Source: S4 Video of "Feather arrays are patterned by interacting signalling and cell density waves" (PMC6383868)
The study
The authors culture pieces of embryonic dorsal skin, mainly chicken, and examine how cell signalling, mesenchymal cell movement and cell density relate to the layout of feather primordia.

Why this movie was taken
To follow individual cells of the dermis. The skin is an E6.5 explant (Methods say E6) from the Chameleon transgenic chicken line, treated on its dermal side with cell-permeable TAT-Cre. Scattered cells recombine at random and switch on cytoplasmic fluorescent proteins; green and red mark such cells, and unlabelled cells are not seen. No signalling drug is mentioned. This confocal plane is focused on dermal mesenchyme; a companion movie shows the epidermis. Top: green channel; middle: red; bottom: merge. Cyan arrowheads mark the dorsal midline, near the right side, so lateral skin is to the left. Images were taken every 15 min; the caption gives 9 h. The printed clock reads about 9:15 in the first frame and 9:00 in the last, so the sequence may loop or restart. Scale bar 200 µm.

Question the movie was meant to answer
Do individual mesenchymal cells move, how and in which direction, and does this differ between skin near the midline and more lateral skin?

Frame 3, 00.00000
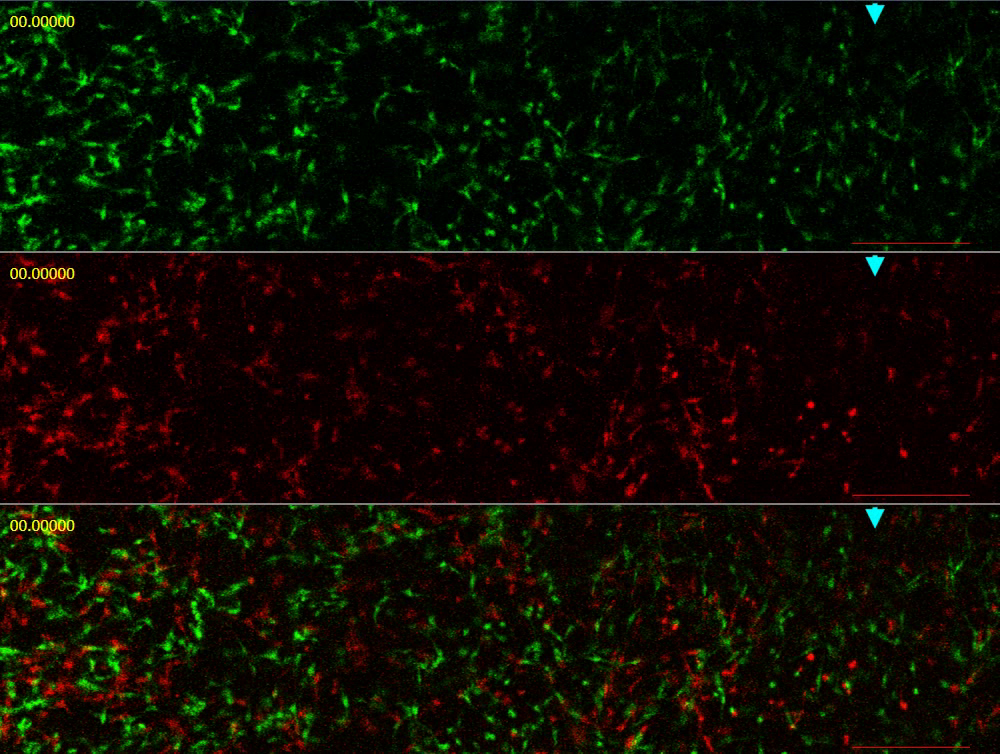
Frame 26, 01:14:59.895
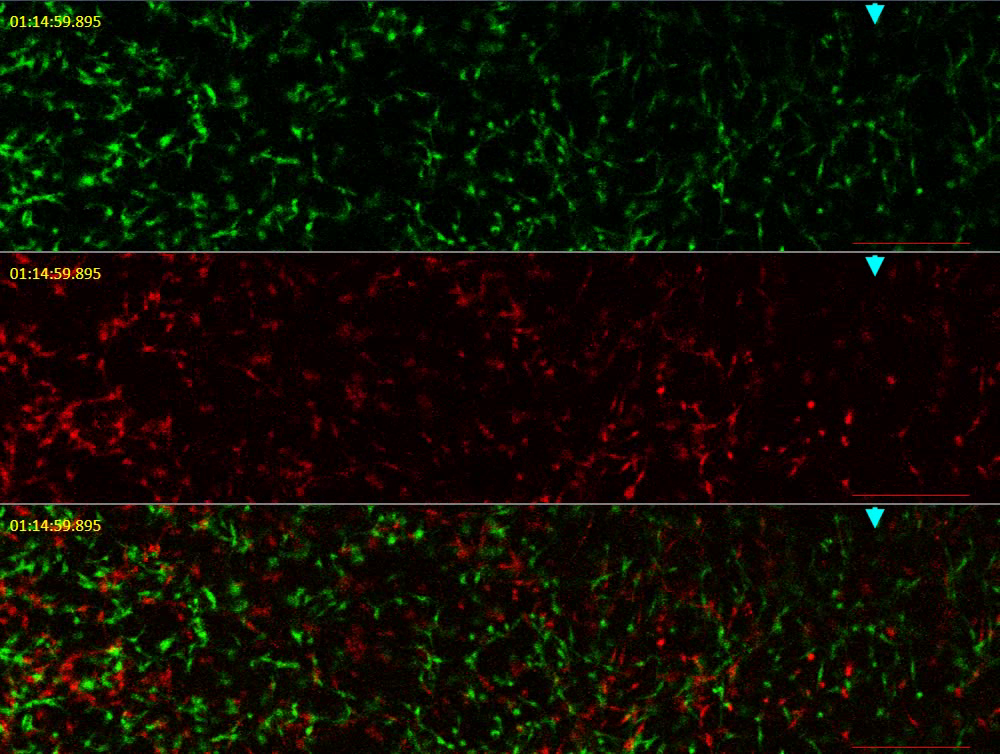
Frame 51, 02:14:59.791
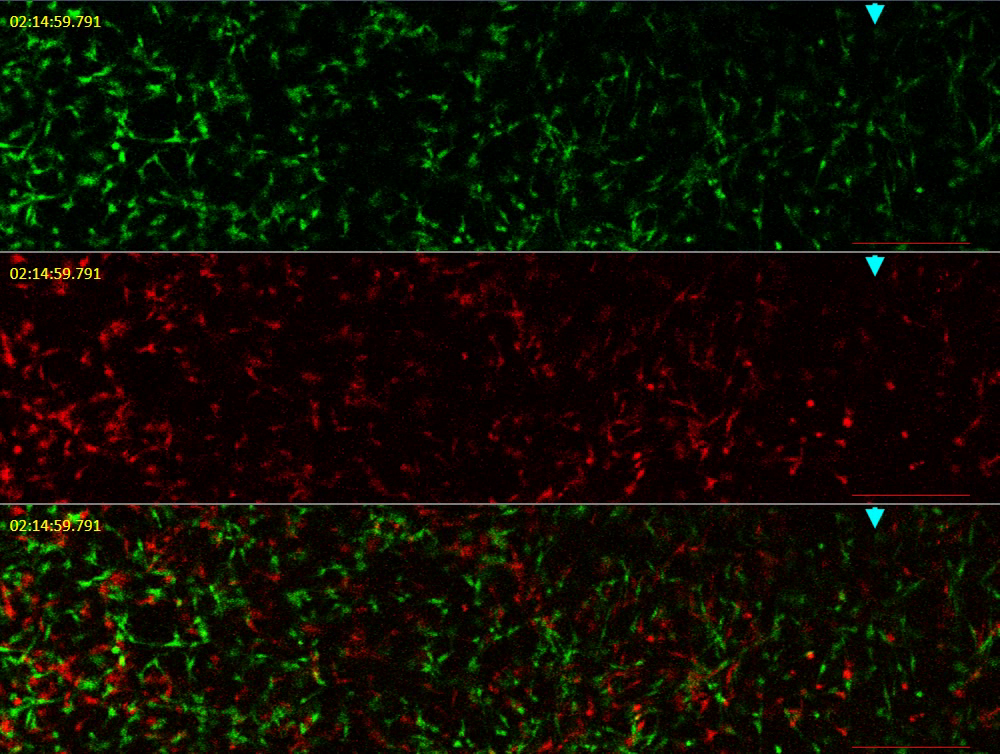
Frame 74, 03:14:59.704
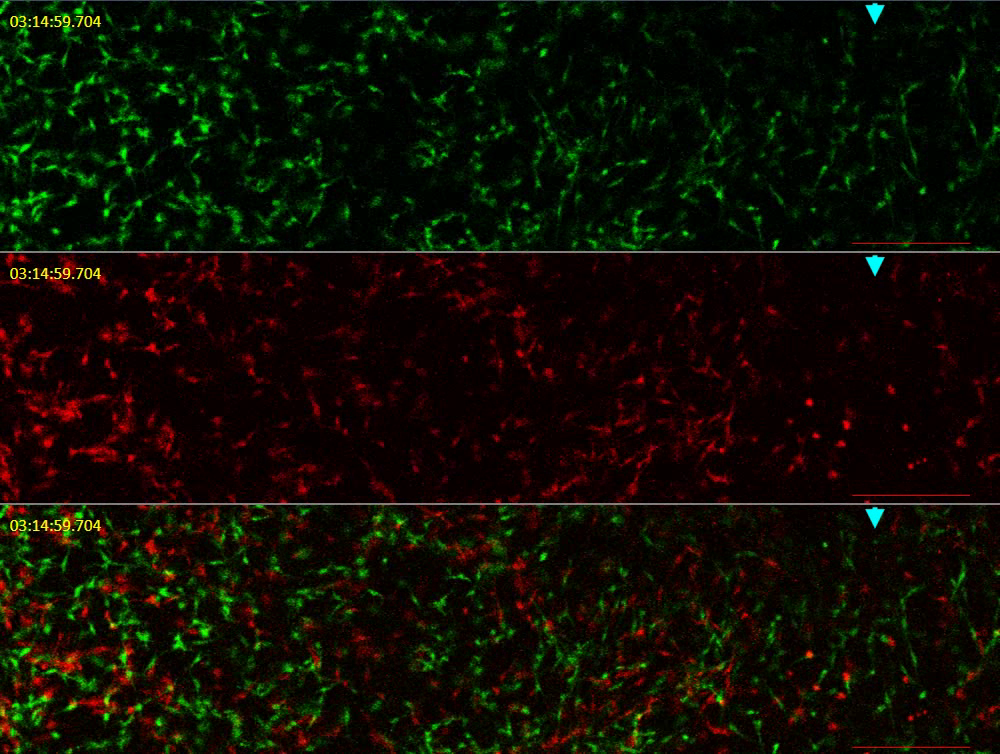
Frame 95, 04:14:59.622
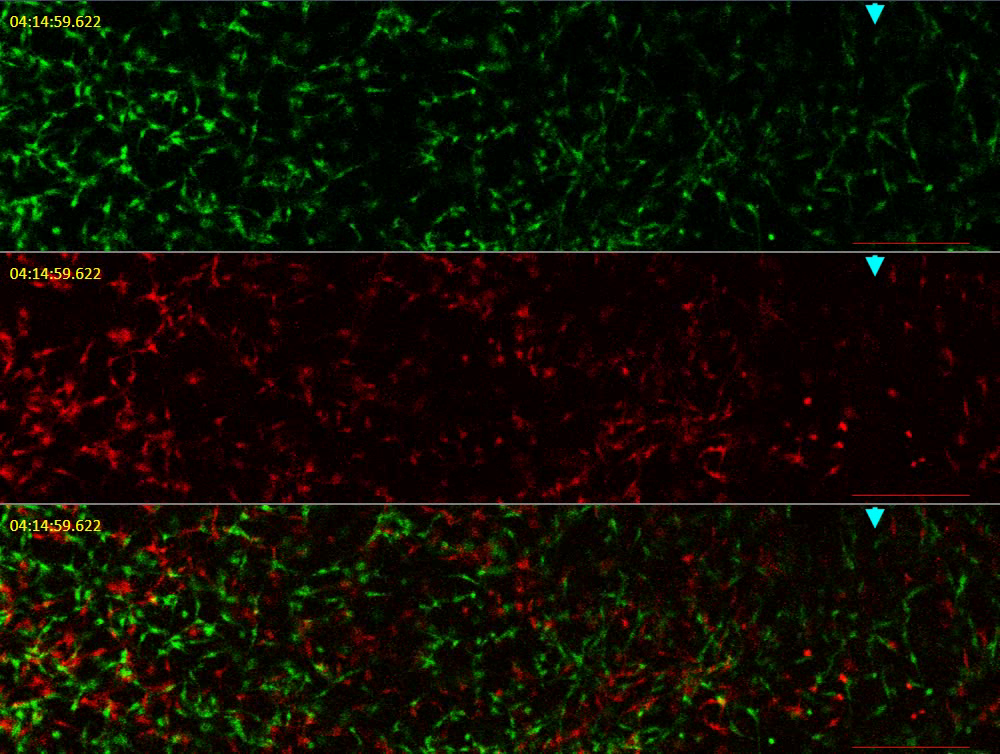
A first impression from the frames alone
Lateral and more medial mesenchyme drift toward each other, and their meeting line jumps outward from the midline. Tracking in the notes gives lateral mesenchyme moving about 1–4 µm/h toward the midline. After about 4:15–4:30 intermediate mesenchyme moves about 2–5 µm/h away from it. The meeting line lies about 0.36 mm from the midline until 4:30 and about 0.7 mm afterwards. The companion epidermal movie shows a similar outward shift, from about 0.43 to 0.6 mm. Opposite motion on the two sides of a line rules out simple stage drift. In chick back skin, feather rows are added from near the midline outward, so a convergence line that moves outward could be the mechanical side of an advancing patterning front, raising local dermal density before condensations are visible. That link is inference. Relaxation or curling of a cut explant could also do it.

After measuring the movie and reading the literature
Skin flows meet; meeting line shifts outward
In one piece of chick embryo back skin, deep skin cells from the side and from nearer the midline drift toward each other, and after about four hours their meeting line shifts from about 0.4 to 0.7 mm from the midline, resembling the outward-moving front that the same paper already plots in other skin cultures.

The motion is real in the one explant shown. What causes it is untested: there is no patterning reporter, depth series, nuclear count or second Chameleon explant to try.

After removing repeats the movie has 37 time points. Cross-correlation of the dermal plane shows lateral mesenchyme moving toward the midline at 1-4 um/h, and mesenchyme 160-300 um out moving away at about 3 um/h from the start. At about 4.25 h the band 430-610 um out reverses; at 570 um from +3.9 to -4.0 um/h. Both colours show it, and spot links at 605 um give +4.2 then -3.2 um/h (738 and 744 links). At 562 um, 4 of 4 rows along the body axis change sign. The meeting line lies at 350-450 um until 3.75 h and at 690-760 um from 4.25 h, with both present at the change. Each estimate spans about 1.5 h, so 'jump' is not proven. An injected step was recovered.

Among 3 other movies, one repeats the outward march clearly. In S2, mesenchyme-only label shows the line at about 1150, 1330, 1640, 1740 and beyond 1860 um at five successive sampled times, and the other side mirrors it. S1 agrees by eye only. The epidermal S3 shifts from about 0.47 to 0.57 mm, scatters in shorter windows and may be the same skin.

The source paper already plots this pattern in S10C and Fig 4E, and writes that midline movement is followed by progressively more lateral clustering. The Chameleon skin had about 22 h of culture before imaging, so the change falls near 26 h, when the outward band starts in S2. I infer that S4 catches the start of that front (about 60%).

Against this: tissue behind the new line turns back inward and the old line becomes a line of divergence, as recoil might give; no condensate is visible; and the paper calls deep mesenchymal movement random and net movement almost entirely toward the midline. The first reader's claim of a mechanical front raising density is not shown: labelled intensity rises slightly but without a ridge, and the authors argue that compression does not start the wave.

What the paper does not describe is this particular shift and its divergence line. Both rest on one explant. Ordinary in kind, low interest.

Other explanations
1. Relaxation, recoil or curling of the explant, about 25%. For: a whole band reverses and the old meeting line becomes a divergence line; depth was not measured. Against: similar geometry on both sides in S2; the sharpness proxy shows no jump at the switch, though at 400-560 px it drifts from 0.023 to about 0.018.
2. Slow fluctuation of tissue flow unrelated to rows, about 15%. For: one explant, one reversal; vy also swings over hours in both planes. Against: the later state lasts about 4.5 h.
3. Stage drift, tile seams or repeated frames, below 3%. Against: opposite signs at one time; repeats removed; the reversing zone (about 520-620 px) lies away from the dark strip near 370 px. No explicit seam test was run.
4. Focal plane sliding through tilted tissue, about 5%, overlaps rival 1. For: the left of S3 is nearly empty. Against: linked spots give the same answer as correlation, though spot links in one plane cannot exclude it.

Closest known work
Nearest: PMC6383868 (source, opened), S10C and Fig 4E: opposing flows with an outward-moving meeting line. What is left as new: the shift seen at single-cell label in S4, with a band that reverses and a divergence line behind it (1 explant).
PMC6448946 (opened, passages): commentary on the source; medial-to-lateral EDA wave and aggregation; no flow map.
PMC13226717 (opened, passages): epidermal and dermal flows around single buds, E7 chick; not tract-wide.
PMC9584522 (opened, passages): row-by-row primordia, dermal anisotropy, motility; no tract-wide meeting line in what was read.
PMC10553821 (search abstract only): dispersal of newly divided mesenchymal cells into condensates.

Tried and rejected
Same-explant test of S3 and S4: pixel correlation near zero, 15-min velocity fluctuations r = -0.10 to 0.35, clocks within milliseconds: undecided. Density rise at the line: from first to last frame, labelled intensity at about 605-740 um rises a little (green +2.7 and +4.7, red +5.8 and +1.6 grey levels in two bins), but lateral skin brightens more (up to about +19) and the next medial... lateral bins do not form a ridge; bleaching, scaling and label maturation are uncontrolled. Matching S12A to S3/S4: not established. Left third of S3: too few cells. S2 red channel left of the midline has no signal, ignored; S2 green and red on the right differ in position at 26.7 and 32.7 h (about 1560 v 1640; beyond 1860 v 1740 um).

